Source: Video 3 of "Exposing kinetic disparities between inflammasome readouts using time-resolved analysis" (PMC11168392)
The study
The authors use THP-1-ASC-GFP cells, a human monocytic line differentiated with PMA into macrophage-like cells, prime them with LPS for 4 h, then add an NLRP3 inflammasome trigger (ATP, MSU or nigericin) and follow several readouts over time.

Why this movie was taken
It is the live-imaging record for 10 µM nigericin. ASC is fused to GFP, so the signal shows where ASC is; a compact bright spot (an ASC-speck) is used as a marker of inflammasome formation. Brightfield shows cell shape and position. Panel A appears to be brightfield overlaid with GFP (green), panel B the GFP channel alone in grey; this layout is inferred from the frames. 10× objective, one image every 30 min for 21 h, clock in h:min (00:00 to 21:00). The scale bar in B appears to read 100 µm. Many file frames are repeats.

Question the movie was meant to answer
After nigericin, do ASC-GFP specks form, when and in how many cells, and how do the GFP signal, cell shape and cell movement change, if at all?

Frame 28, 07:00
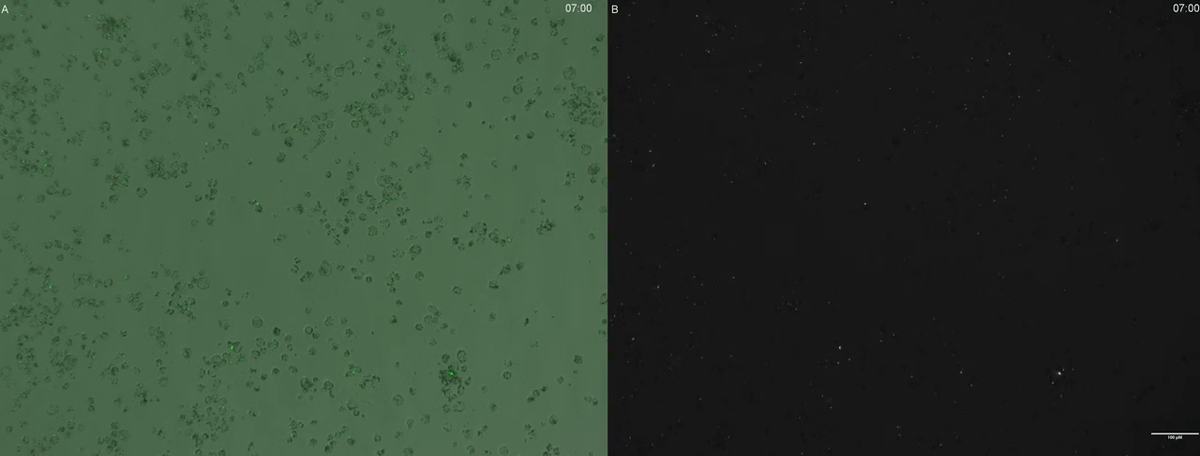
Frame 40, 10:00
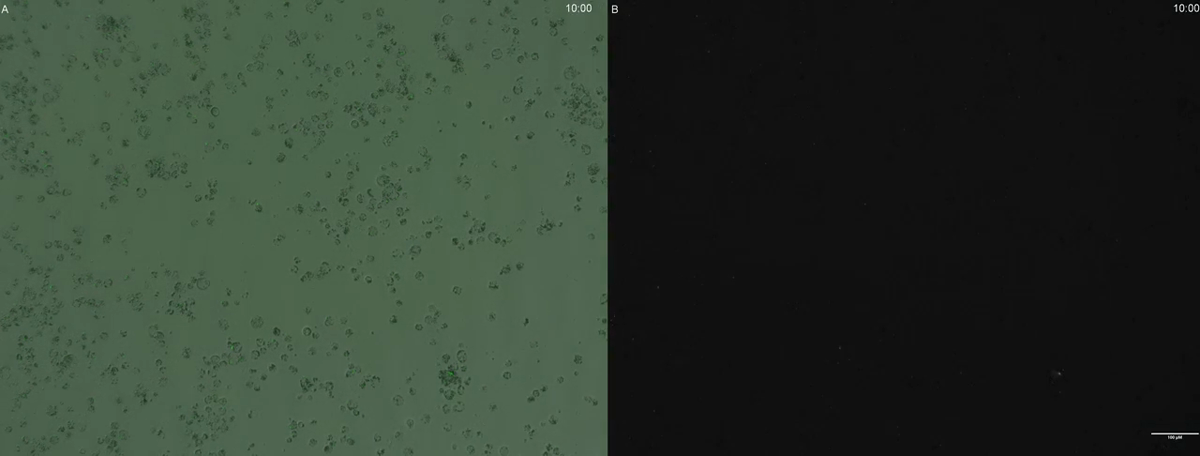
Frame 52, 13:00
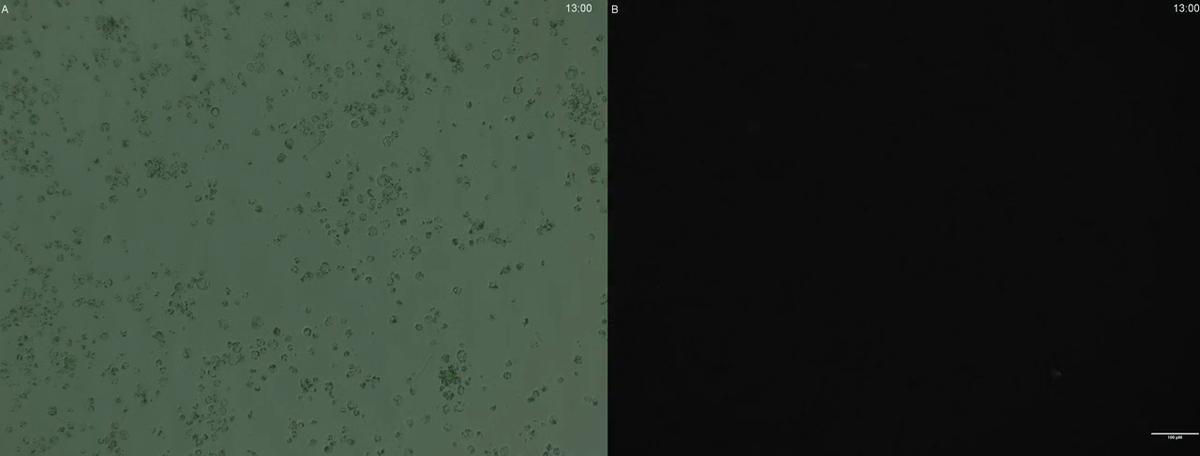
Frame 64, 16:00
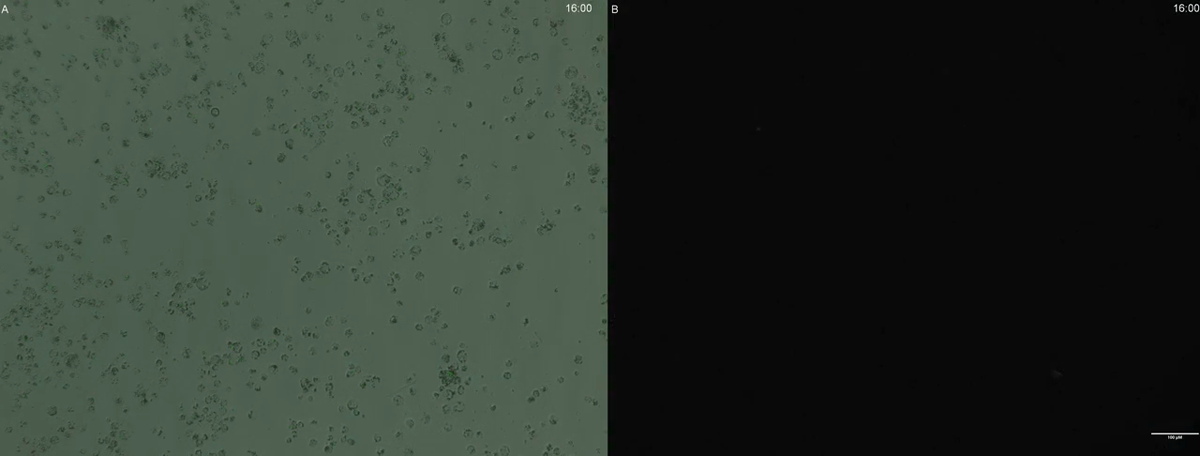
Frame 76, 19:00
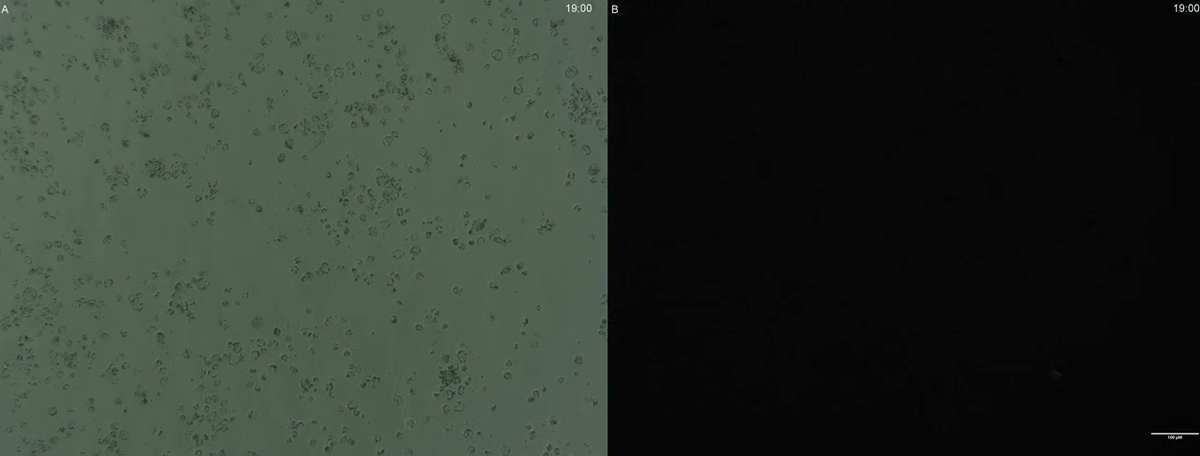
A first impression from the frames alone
ASC-GFP rises for hours before the speck: adaptor level may set the moment of the switch. Seen: a cell with no visible ASC-GFP early gains a faint glow by about 10:00, clear by 13:00 and brighter to 14:30 while the background falls, then forms a speck at 15:00. Known: potassium loss activates NLRP3, and death-fold adaptors such as ASC can nucleate from a supersaturated pool. Inference: NLRP3 could have been ready for hours with ASC too scarce, so that rising ASC carried the cell over threshold. It also implies protein synthesis long after nigericin, so the cell may have regained potassium. Autofluorescence from digested material could account for part of the rise.

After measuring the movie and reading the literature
Late ASC-GFP glow before one delayed speck
One macrophage that outlived the first hours of nigericin slowly gained a faint ASC-GFP glow and then packed it into a speck at 15 h, but the inflammatory primer itself switches on the tagged protein in this cell line, and in these movies brighter cells were generally not more likely to form a speck.

What cannot be tested comes first: the files hold no synthesis block, no pH or potassium measure, no second fluorescence channel and no view of endogenous ASC. The cause of the rise therefore stays inferred.

What is seen is one cell. Nigericin makes most THP-1-ASC-GFP cells speck and die within about two hours. This one stays alive, merges with or takes in a neighbouring body at 5.5 h and enlarges. Its GFP is in the noise to 8 h, marginal at 8.5-10 h, back to noise at 11 h, and clear from 12 h (291-497 integrated counts; random-position 95th percentile 53-183). At 15.0 h a 71-count speck appears, the diffuse glow drops and the cell collapses. The speck holds about 0.6 of the earlier glow. The observation is right, with two corrections: 10:00 is marginal, and total glow is flat, not climbing, from 12 to 14.5 h.

The condensation says the glow was mostly ASC-GFP and not digested debris. Why it rose is open. In this line ASC-GFP sits under an NF-kB promoter switched on by LPS, and 7 of 8 ATP and 10 of 11 MSU cells tracked diffuse for 21 h brighten by more than 1.2-fold. That makes a brightening survivor ordinary. Recovery from nigericin acidification, a quencher the authors name, could do the same without synthesis.

The claim that adaptor level sets the moment came out against. Sorted by brightness, dim, middle and bright nigericin cells specked by the next frame in 24/45, 25/44 and 23/45 cases at 0-2 h; MSU gave 7/78, 7/77 and 8/78, then 14/142, 16/143 and 7/142 at 2-6 h. Two of the three late-specking nigericin cells traced did not rise first. The other way, MSU at 6-12 h gave 5/218, 5/219 and 10/218, and 31 of 36 MSU specks at 3-6 h followed a rise, at a time when the population as a whole was rising. These are ASC-GFP levels, not total ASC, and cell-frames repeat cells.

All nine source figures were opened. None shows the rise, and untreated wells carry about 4-7 specks at any hour, so one late speck need not be a delayed nigericin response. Titrated ASC with a set optogenetic seed has been studied: permeabilisation increased with ASC, and endogenous ASC was judged already supersaturated.

Verdict: a real single-cell event, most likely reporter induction in a survivor followed by a late trigger of unknown cause. A constitutive ASC-GFP line, or cycloheximide after 3 h, would decide.

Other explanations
1. Rising ASC carries the cell over a nucleation threshold with NLRP3 already active (first reader): about 7%. For: order of events in 1 cell; MSU 6-12 h lean. Against: terciles in nigericin and 3 of 4 MSU windows, 2 of 3 late cells without a rise, flat total glow for 2.5 h before the speck, unseen endogenous ASC. 
2. Recovery of cytosolic pH un-quenches existing ASC-GFP, no new synthesis: about 18%. For: the authors invoke nigericin acidification and GFP pH sensitivity. Against: ATP and MSU cells also rise, without nigericin. Cannot be separated here; it may add to the main reading. 
3. Autofluorescence of digested material: about 5%. For: a neighbouring body merges with the cell at 5.5 h. Against: the glow condenses into the speck. No other fluorescence channel to decide. 
4. Display, background or focus only: about 5%. For: few grey levels, compression blocks at 12.0 h, scatter at 11 h. Against: random positions stay near 0 and a speck follows at the same place. 
The merged body might have supplied the late trigger; no speck was seen in it; untested.

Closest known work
Nearest opened: PMC13139490 (passages), the same group's follow-up on previously obtained images: gives the NF-kB promoter and LPS induction and tracks speck lifetimes; it reports no link between a speck's lifetime and its time of formation. Differs: in the passages read, pre-speck diffuse level is not analysed. 
PMC13012725, eLife 2026 (opened in passages): ASC is supersaturated before the trigger; after an optogenetic AIM2 seed, membrane permeabilisation increases with dox-titrated ASC. Same: adaptor level and a switch. Differs: set seed and titration below endogenous level; it shows amplification, not that a later rise times the switch, and argues against endogenous ASC being scarce. 
Seen in search only: PMC10055258 (its preprint), PMC8566762. 
Left as new: one survivor with a visible glow-then-speck sequence 15 h after nigericin, and the level-tercile count, both small.

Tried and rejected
Fixed and brightfield-tracked ROI with random-position controls. Whole-field search for late risers and late specks. Speck-event detector in three movies: includes debris and misses the two dimmer late specks, so ranges are indicative. First 'diffuse cell' filter too strict, replaced. Site (931,384) set aside: specks move through it. Panel A green excess agrees weakly (2.5 at 10.5-11 h, 0.1-0.4 at 11.5-12 h, 2.6 at 14.5 h). Tracking is by nearest neighbour: only 8 of 143 ATP and 16 of 188 MSU tracks last 21 h, so bright, still cells are probably over-represented. Cell-frames in the tercile test are not independent. Counts were not compared across movies as concentrations, since display scaling may differ.

